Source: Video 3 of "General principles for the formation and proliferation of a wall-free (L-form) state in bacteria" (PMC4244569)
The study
The authors block production of the peptidoglycan cell wall precursor, with drugs or by gene deletion, in several bacterial species kept in osmoprotective, high-sucrose medium. They then examine the resulting wall-free cells, called L-forms, including whether and how they multiply.

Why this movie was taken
It is part of the basic description of E. coli L-forms, for comparison with L-forms of other bacteria. The strain is RM345, with the chromosomal murA gene deleted; MurA is an enzyme of the wall precursor pathway. Cells are on solid osmoprotective medium (the caption says nutrient agar/MSM; the methods describe a thin 1% agarose film in nutrient broth/MSM with fosfomycin, a MurA inhibitor). Single-panel phase contrast with a 100x oil lens, no fluorescent marker: grey levels show optical density differences, not a specific molecule. One image every 5 min, clock printed in the frames from 0 to 225 min. Scale bar 3 µm.

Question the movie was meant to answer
What happens to the size, shape and number of individual wall-free E. coli cells over time, and if new cells appear, how do they arise?

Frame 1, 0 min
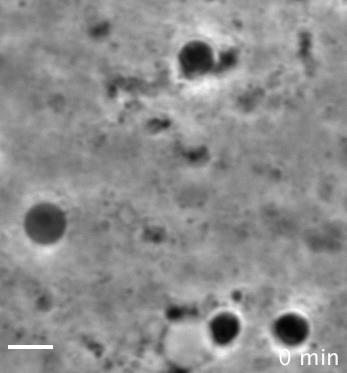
These E. coli cells lack murA, so they cannot make the precursor of peptidoglycan, the mesh that normally holds the cell as a rod and bears its turgor. In walled E. coli, the MreB-directed machinery elongates that rod and FtsZ directs wall synthesis inward at mid-cell to divide it. Without a wall, the cytoplasm is enclosed only by membranes (in Gram-negatives probably both inner and outer), and sucrose in the medium keeps osmotic influx from bursting it. The experiment asks whether such cells can still grow, and whether they can multiply without wall-based division. In Bacillus L-forms, excess membrane synthesis is thought to raise surface area relative to volume until the cell deforms and breaks up.

At the start, four dense cells have relaxed into near-spheres about 2–2.7 µm across, as expected when membrane tension alone sets shape. Three are very phase-dark, so their cytoplasm is concentrated and they are probably intact. The fourth, toward the left, is larger and paler, suggesting diluted contents; its viability is uncertain. The uppermost cell touches a small dark body that could be a protrusion, a fragment or a neighbour. A pale round body beside one lower cell is probably a lysed ghost or empty vesicle, and the scattered dark material is probably debris. Growth cannot be judged yet.

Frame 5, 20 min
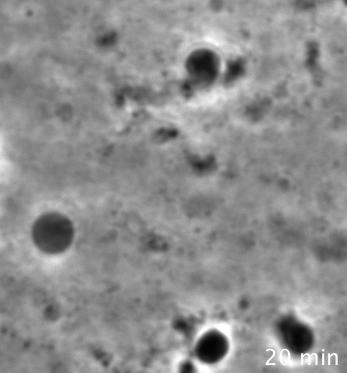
The lower right cell is losing its spherical shape: it is nearly round until about 5 min, elongates by 10 min, and by 15–20 min has pushed out a broad dark lobe still continuous with the cell body. A sphere encloses the most volume for its membrane, so the lobe requires extra surface, probably from continued lipid synthesis, or else some loss of volume. Without a wall, little resists such bulging. It is not yet division.

The pale body vanishes abruptly between 15 and 20 min, consistent with a fragile ghost or vesicle rupturing. The adjoining dense cell shifts about 1.5 µm into the freed space and loses the corner it had beside the ghost, so the ghost had probably been pressing on it.

The uppermost cell gradually develops a small lobe on its lower left, though debris there makes its origin uncertain. A clear gap now separates it from its small dark neighbour, making a protrusion less likely. The paler cell stays round and unchanged in size, showing no sign of growth.

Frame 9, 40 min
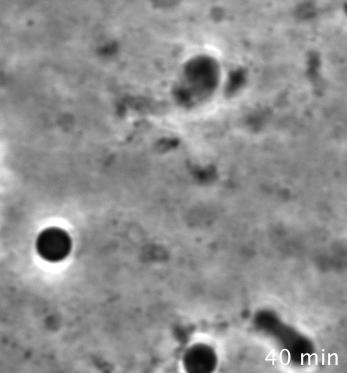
The lower right cell is being remodelled from a sphere with a lobe into a dumbbell. Its lobe lengthens by 30 min, and by 35–40 min two dense ends are joined by a narrower, still continuous bridge. The original body shrinks as the new end fills, so cytoplasm is probably flowing into the extension. Surplus membrane can accommodate this shape, but nothing here shows what drives the flow, and the cell has not divided.

The uppermost cell enlarges and bulges toward its lower left, with unevenly dense contents; growth is likely, though flattening could contribute.

The paler cell changes abruptly between 30 and 35 min: its diameter falls by nearly a fifth and it becomes very phase-dark. Sudden water loss could concentrate it, but a flattened cell rounding up would also look narrower and darker through its greater thickness. Lysis would do the opposite, so the earlier suggestion of diluted contents is weakened. The lower middle cell stays round and dense.

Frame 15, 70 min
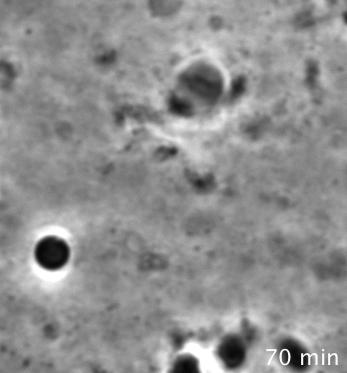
The dumbbell-shaped cell divides. From 40 to 60 min its far end keeps swelling into a broad, irregular lobe while the bridge still holds. By 65 min the bridge is gone and two dense bodies lie apart, a clear gap between them. About an hour of slow reshaping thus ends in scission within one 5 min interval, although a tether too thin to resolve could persist. The new cell jumps over 1 µm from its sibling and rounds up, and the lower middle cell shifts aside, probably pushed. This suggests release of tension in the bridge. Surplus membrane making the neck unstable fits, but FtsZ's role is untested here. A pale lobe beside the new cell may be a detached fragment or debris.

The uppermost cell widens but becomes paler, its dense material confined to a band and a lower-left lobe. Swelling or flattening therefore probably contributes, weakening growth as the sole explanation. The left cell remains round, dense and unchanged.

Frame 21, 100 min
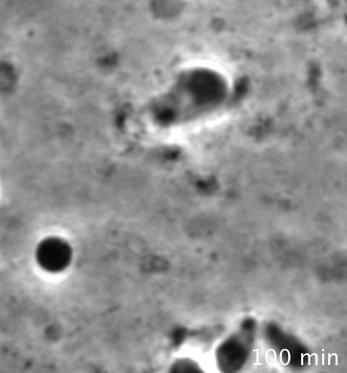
Both siblings from the division are deforming again within about 35 min of separating, so scission has not left them as stable spheres. The nearer one broadens toward its upper right from 80 min, then by 95-100 min extends a narrow neck ending in a dense knob; the other stretches into a tapered shape. Continued membrane synthesis outpacing volume would explain this. The small lobe beside the nearer sibling darkens at 75 min and is largely gone by 80 min as the cell broadens toward it, so it may have been a reabsorbed protrusion rather than the fragment or debris suggested earlier.

The uppermost cell stays broad and pale until 80 min, turns angular at 85 min, and by 95 min is pear-shaped, extending among the debris. Dense cytoplasm gathers at its rounded end, with a smaller spot in the lobe. Its darkening suggests a flattened cell thickening locally; the pale region between could be a vacuole or swollen periplasm. It has not divided.

The left cell remains spherical, without clear growth.

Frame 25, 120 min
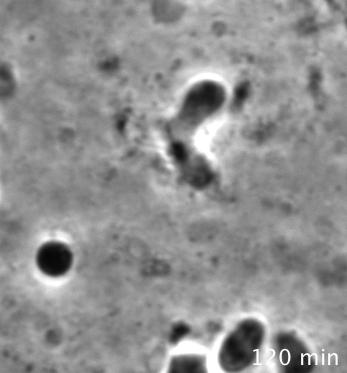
The uppermost cell converts its pear shape into a long, bent extension. Up to 110 min its dense spot at the lobe shifts only slightly, then at 115 min the lobe turns toward the lower right, and by 120 min its tip has advanced about another 2 µm, reaching the site of a debris clump. The rounded head narrows as this happens, so existing cytoplasm and membrane are probably being redistributed; 5 min seems too fast for growth alone. A pale neck appears to link head and lobe, making this probably one cell, though debris obscures the tip. The dense spot, carried along in the lobe, could be condensed cytoplasm.

The two siblings show that protrusions need not lead to scission. The nearer one's narrow neck and knob widen steadily until the cell is a broad oval, and the other's tapered end becomes blunt. Filling with cytoplasm, perhaps with growth, would explain both. No division is visible, and the left cell remains an unchanged sphere.

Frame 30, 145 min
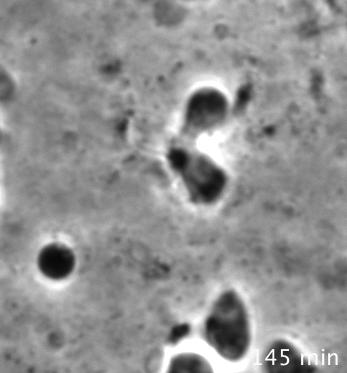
The uppermost cell is splitting its cytoplasm between two bodies. Between 120 and 125 min the head loses nearly 1 µm² of projected area while the lobe gains more than that and darkens, which suggests contents flowing through the neck, as in the first dumbbell. From then to 145 min the head rounds up without shrinking further, at about 4.4–4.7 µm², while the lobe still expands from about 6.5 to 7.7 µm². Growth or flattening therefore explains the later gain better than emptying of the head. The neck thins and fades meanwhile, and at 145 min only a faint pale tail remains, so the bodies are separated or nearly so, but a thin tether cannot be excluded. Surplus membrane could make the neck unstable, though the driving force is not shown.

The oval sibling bulges at 130 min, draws out a pointed tip by 135 min, then fills it into a broader, longer cell, from about 3.7 to 4.5 µm, with nearly 30% more area. Growth is likely, although flattening may contribute. A small dark body beside it becomes a side bump at 140 min and merges into its outline by 145 min: fusion, overlap or a reabsorbed protrusion would all look alike. The left cell stays an inert-looking sphere.

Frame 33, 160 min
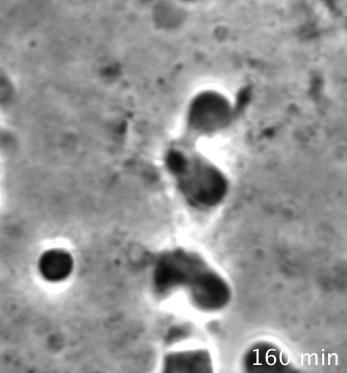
The oval sibling is being remodelled into a second dumbbell, and the whole cell shifts as it reshapes. At 150 min its upper end becomes angular. By 155 min it has sent a lobe toward the upper left and bent into a kidney shape, and by 160 min two dense ends are joined by a broad, paler bridge, so cytoplasm is still continuous and division has not occurred. The rear end withdraws by more than 2 µm as the lobe advances, which suggests that contents are flowing forward, perhaps helped by pressure from the crowded cells behind; active motility need not be invoked. Its curved length now looks greater, consistent with more membrane and growth, though a thinner, stretched cell would look similar.

The lower middle cell, cut off by the field edge, is rounded at 145–150 min and returns by 155 min to a flat-topped outline it had already shown at 120–135 min, so it too is deforming reversibly, perhaps squeezed under the agarose.

The uppermost pair keeps its arrangement while the lower body expands slowly, and the faint tail persists, leaving complete separation unproven. The left cell stays dense and shows no growth; between 155 and 160 min it narrows from about 2.3 to 2.15 µm and its halo brightens as the kidney-shaped cell approaches. Slight water loss would fit, or a flattened cell rounding up thicker if its neighbour lifts the agarose.

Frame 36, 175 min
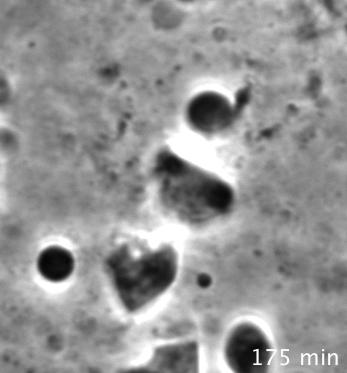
The second dumbbell resolves very unequally: its cytoplasm drains into the leading lobe and a small body pinches off behind. At 160 min the rear lobe is as dense and nearly as broad as the front one. By 165 min it has shrunk to a narrow tail while the front widens, and by 170 min the tail has gone, leaving a round, dense body about 1 µm across beyond a clear gap. This strengthens the case for flow between lobes. The tail probably became unstable and its tip sealed into a sphere, so the size of the offspring depends on how much content remains when the neck breaks. Whether this one carries a chromosome or can grow is unknown. The large cell turns angular and notched by 175 min.

The uppermost pair's pale link is lost by 170 min, making separation much more convincing. The lower partner then broadens, pale between two dense ends, so it may be flattening as well as growing. The left cell remains an essentially unchanged sphere.

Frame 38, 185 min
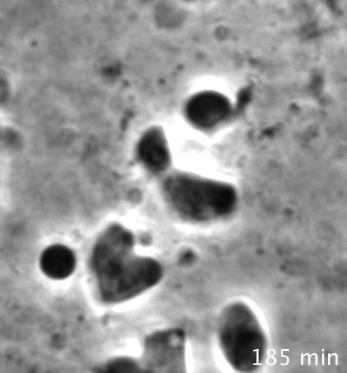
The lower partner of the uppermost pair is budding off one of its dense ends. At 175 min that end is a corner of the broad cell. By 180 min a neck has rounded it into a knob, and by 185 min it is a much larger teardrop of about 4.4 µm², touching the parent only at a narrow, pale junction. The parent narrows and darkens meanwhile while the total area of the two hardly changes, so cytoplasm probably flowed through the neck, though separation is not proven. The dense spot long carried in that end now shows a paler centre inside the bud, so it may be a vesicle or condensed body that the bud inherits. The rounded head above becomes oval and slightly pointed, so it too is deforming again.

The notched cell deepens its cleft into two broad lobes, still joined by a wide base, and shifts toward the left sphere. Small pale vesicles appear beside it and the budding cell, possibly shed membrane, though debris is an alternative.

The small offspring drifts more than 1 µm and turns paler and irregular, which could mean leakage or loss of focus; its viability is now doubtful. The left cell remains an unchanged sphere.

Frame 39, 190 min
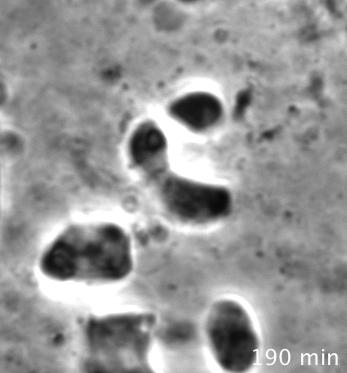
The notched cell loses its cleft instead of dividing, as its two lobes draw back into one broad body, so a deep furrow is still reversible without a wall to fix it. The cell also advances onto the left sphere, which had stayed separate throughout. By 190 min they share one outline of about 14 µm², no larger than the broad cell alone had been, with a rounded, ring-marked end at the sphere's exact place. That end is distinctly paler than the sphere was. Membrane fusion with some dilution, or damage to the sphere, would fit; simple overlap of an unchanged dense sphere fits less well, while the sphere-like end argues against full mixing.

The budding cell has not separated: its narrow junction is now a wider, pale neck. The ring-edged body in the bud is now clear. The head above draws into a teardrop pointing toward the bud and leaves its small dark neighbour behind.

The small offspring is no longer recognisable as a dense body. It may be one of the pale vesicles near the broad cell, which would fit leakage. The cell at the lower edge extends further into view, broad and unevenly dense; growth, flattening or displacement could contribute.

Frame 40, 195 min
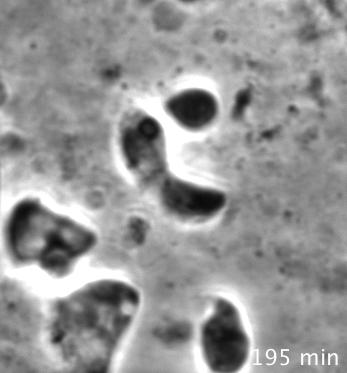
The broad cell keeps moving past the left sphere's site, and the sphere is losing its identity there. The broad cell's dense margin now forms a crescent beyond that site and its opposite end tapers, while a round, ring-edged body bulges from its lower side where the sphere had stood. This body is much paler than the sphere was, so the broad cell may be wrapping around a sphere that has lost content, or the two may have partly fused; phase contrast cannot separate these. Large pale areas in the broad cell could be vacuoles or thinly spread cytoplasm.

The cell at the lower edge surges farther into view as a broad, patchy lobe. Such an advance in 5 min suggests displacement or flow more than growth, and it may help push the broad cell away. A small bright inclusion, about 0.6 µm across, lies near its margin.

The bud lengthens and widens while its parent narrows, from about 9 to 7.4 µm², consistent with cytoplasm still passing through the open junction. The ring-edged body stays in the bud and is probably an internal vesicle or an overlying one. The head above rounds up, keeping only a short point. The lower right cell pushes out a notched knob, a new deformation. No division is completed.

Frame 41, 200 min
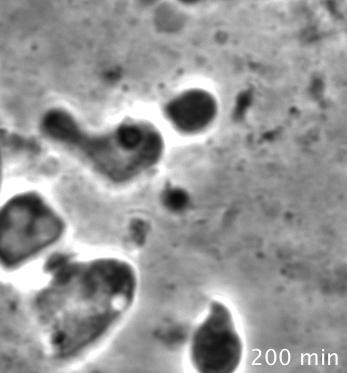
The budding cell resolves very unequally, as the second dumbbell did: the narrowed parent empties into the bud through the neck that was still open at 195 min, leaving only a dense, roughly spherical body about 1.7 µm across beyond a clear gap. Over the same 5 min the bud broadens and throws out a new dense knob on a neck, still continuous with it. That is too fast for growth, so cytoplasm and surplus membrane are probably redistributed, making daughter size depend on when the neck breaks. The bud also becomes paler and spreads, so flattening adds to its apparent size. The ring-edged body travels with the bud, favouring an internal vesicle.

The broad cell slides partly out of view and uncovers small, irregular dense bodies within about half a micrometre of where the left sphere stood, now touching the neighbour below. No intact sphere is recognisable, so it probably broke up or gave up its contents in place, by fusion or lysis, rather than being carried out of view.

The patchy lower cell has moved almost wholly into view, so displacement explains much of its apparent enlargement. The lower right cell's notched knob smooths into a tapered neck.

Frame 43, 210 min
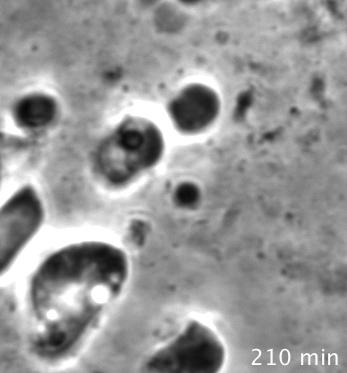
The budding cell divides again, releasing its new knob. The neck that was continuous at 200 min is gone by 205 min, leaving a dense oval about 3.1 by 2 µm beyond a clear gap and nearly 2 µm farther out than the knob had been. By 210 min it has rounded toward about 2.4 µm across and moved only a little more. The stub left on the parent is absorbed too, as expected if tension in the neck is released when it breaks. Two scissions from one lineage within about 10 min argue against a fixed growth-and-division cycle, although FtsZ remains untested. The ring-edged body stays with the parent, and the earlier 1.7 µm offspring remains dense and round, so it appears intact.

The patchy cell takes the irregular dense bodies into its outline by fusion, overlap or reabsorption, and smooths into an oval. Its bright inclusions are probably fluid-filled vacuoles, with cytoplasm crowded around them; the largest widens from about 0.8 to 1.3 µm in 10 min.

The lower right cell retracts its neck into a blunt point while spreading sideways, another reversible protrusion. The broad left cell slides farther out of view.

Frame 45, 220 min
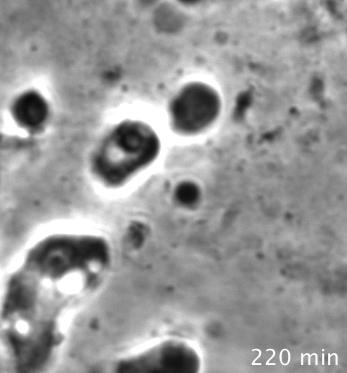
The vacuolated cell is breaking up its cytoplasm inside what still looks like a single envelope. Its smooth oval outline notches on both sides by 215 min. By 220 min a dense cap, a side lobe and a lower lobe are separated by pale regions, yet a faint margin still runs from cap to lower lobe, so this is not yet division. The bright inclusions also change: the largest widens and another appears beside it, by swelling, merging or shifting into focus. In a Gram-negative cell, pale compartments could be vacuoles or enlarged periplasm between the two membranes, which other wall-deficient E. coli can develop (PMC7991099); phase contrast cannot tell these apart.

The parent that budded twice condenses instead: its pale half darkens and its outline smooths, while the ring-edged body stays inside. Rounding up thicker or losing water would explain this. Its latest offspring also becomes more compact, while the 1.7 µm offspring stays dense and unchanged.

The lower right cell loses its point, rounds and slides mostly out of view. The broad left cell is gone from view by 220 min, so neither one's fate can be judged.

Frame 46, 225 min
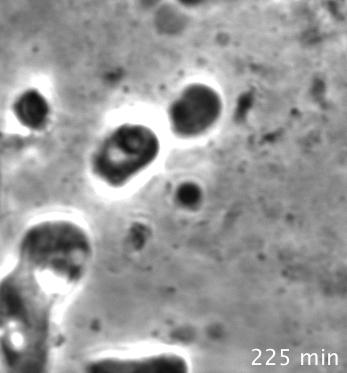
The vacuolated cell gathers its contents into a rounded head on a narrower, pale neck, so the break-up seen at 220 min is becoming a dumbbell-like shape. The flat, dense cap turns into a dome and becomes paler and more even, as its cytoplasm probably spreads through the head. The smaller inclusion beside the large bright one is no longer separate, which suggests merging, while another near the cap's edge fades, by shrinking or leaving focus. Pale material still links head and lower lobe, so no division is shown before the movie ends.

The twice-budded parent and its 1.7 µm offspring barely change. The latest offspring becomes slightly angular, and the original head gains a shallow notch, while the lower right cell, mostly beyond the lower edge, presents a flatter, broader outline.

Overall, these cells multiply by irregular deformation, cytoplasmic flow and scission, giving unequal offspring. Excess membrane fits this behaviour, but neither its synthesis nor FtsZ's role was tested here. In other E. coli L-forms, growth and division continue after FtsZ depletion (PMC11589767), so FtsZ-independent scission is plausible here too. The small offspring's long-term viability remains unknown.

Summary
These E. coli cells, unable to make wall precursor, are bounded by membrane alone, so they begin as near-spheres (0 min). They multiply by repeated deformation: a lobe forms, cytoplasm probably flows through a neck, and the neck sometimes breaks. The lower right cell grew a lobe by 15–20 min, became a dumbbell by 40 min and split by 65 min; both siblings were deforming again by 100 min. One then formed a second dumbbell and shed a body about 1 µm across by 170 min. The uppermost cell became pear-shaped (95–100 min) and separated by 145–170 min. Its lower half then gave two smaller cells, about 1.7 µm across by 200 min and about 2.4 µm across by 205–210 min. Other protrusions and clefts reversed, as at 120 and 190 min. The left sphere did not grow, and lost its dense form in place when a neighbour overran it at 190–200 min. Excess membrane probably allows this reshaping, but its synthesis was not measured. A vacuolated cell was still undivided at 225 min.

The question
The movie answers this partly: clearly for shape and how new cells arise, less so for size and total number. Spheres become lobed, pear-shaped or dumbbell-like (40, 100, 160 min), and new cells arise by scission, often unequal (60–65, 165–170, 195–200, 200–205 min). The uppermost lineage goes from one body to four, whose combined projected area at 225 min is roughly five to six times the starting cell's. The lower right lineage gains a similar factor by 185–195 min. Both are large enough to make growth convincing, although flattening under the agarose may add to them. Total number is uncertain because cells leave and enter view. Thin tethers cannot be excluded, nor was the viability of the small offspring tested.

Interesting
1. *One cell stays spherical.* The left cell narrowed from about 2.6 to 2.2 µm and darkened abruptly at 30–35 min, then stayed between about 2.15 and 2.3 µm until 185 min, with another small, sudden narrowing at 155–160 min. It may be dead, dormant, unable to add membrane, or less squeezed than its neighbours; phase contrast cannot decide (low confidence). Other E. coli became amoeboid L-forms in a 0.7 µm gap but stayed spherical at 1.1 µm (PMC7991099), so confinement may matter as well as membrane supply. Viability and membrane-potential dyes, with cell height measured, would test this.

2. *Neck flow sets offspring size.* Parents can empty as lobes fill, most clearly at 160–170 and 195–200 min, and the 1 µm body shed by 170 min was unrecognisable by 190 min, so some offspring may lack a chromosome (flow: moderate confidence; DNA loss: speculative). A nucleoid label with cytoplasmic GFP would show what each inherits; photobleaching would test neck continuity. FtsZ is already known to be dispensable for division of other E. coli L-forms (PMC11589767), so limiting lipid synthesis and varying confinement are the more informative tests of what drives scission.

3. *Internal compartments.* A ring-edged body seen in the bud from 185 min stayed with that cell to 225 min; it appears to continue a dense spot carried in the same lobe earlier. Bright inclusions enlarged in another cell, one from about 0.6 to 1.3 µm between 195 and 215 min. They could be internal vesicles, vacuoles or swollen periplasm (compartments: moderate confidence; identity: low). Separate inner-membrane, outer-membrane and periplasmic labels in z-stacks would distinguish them.

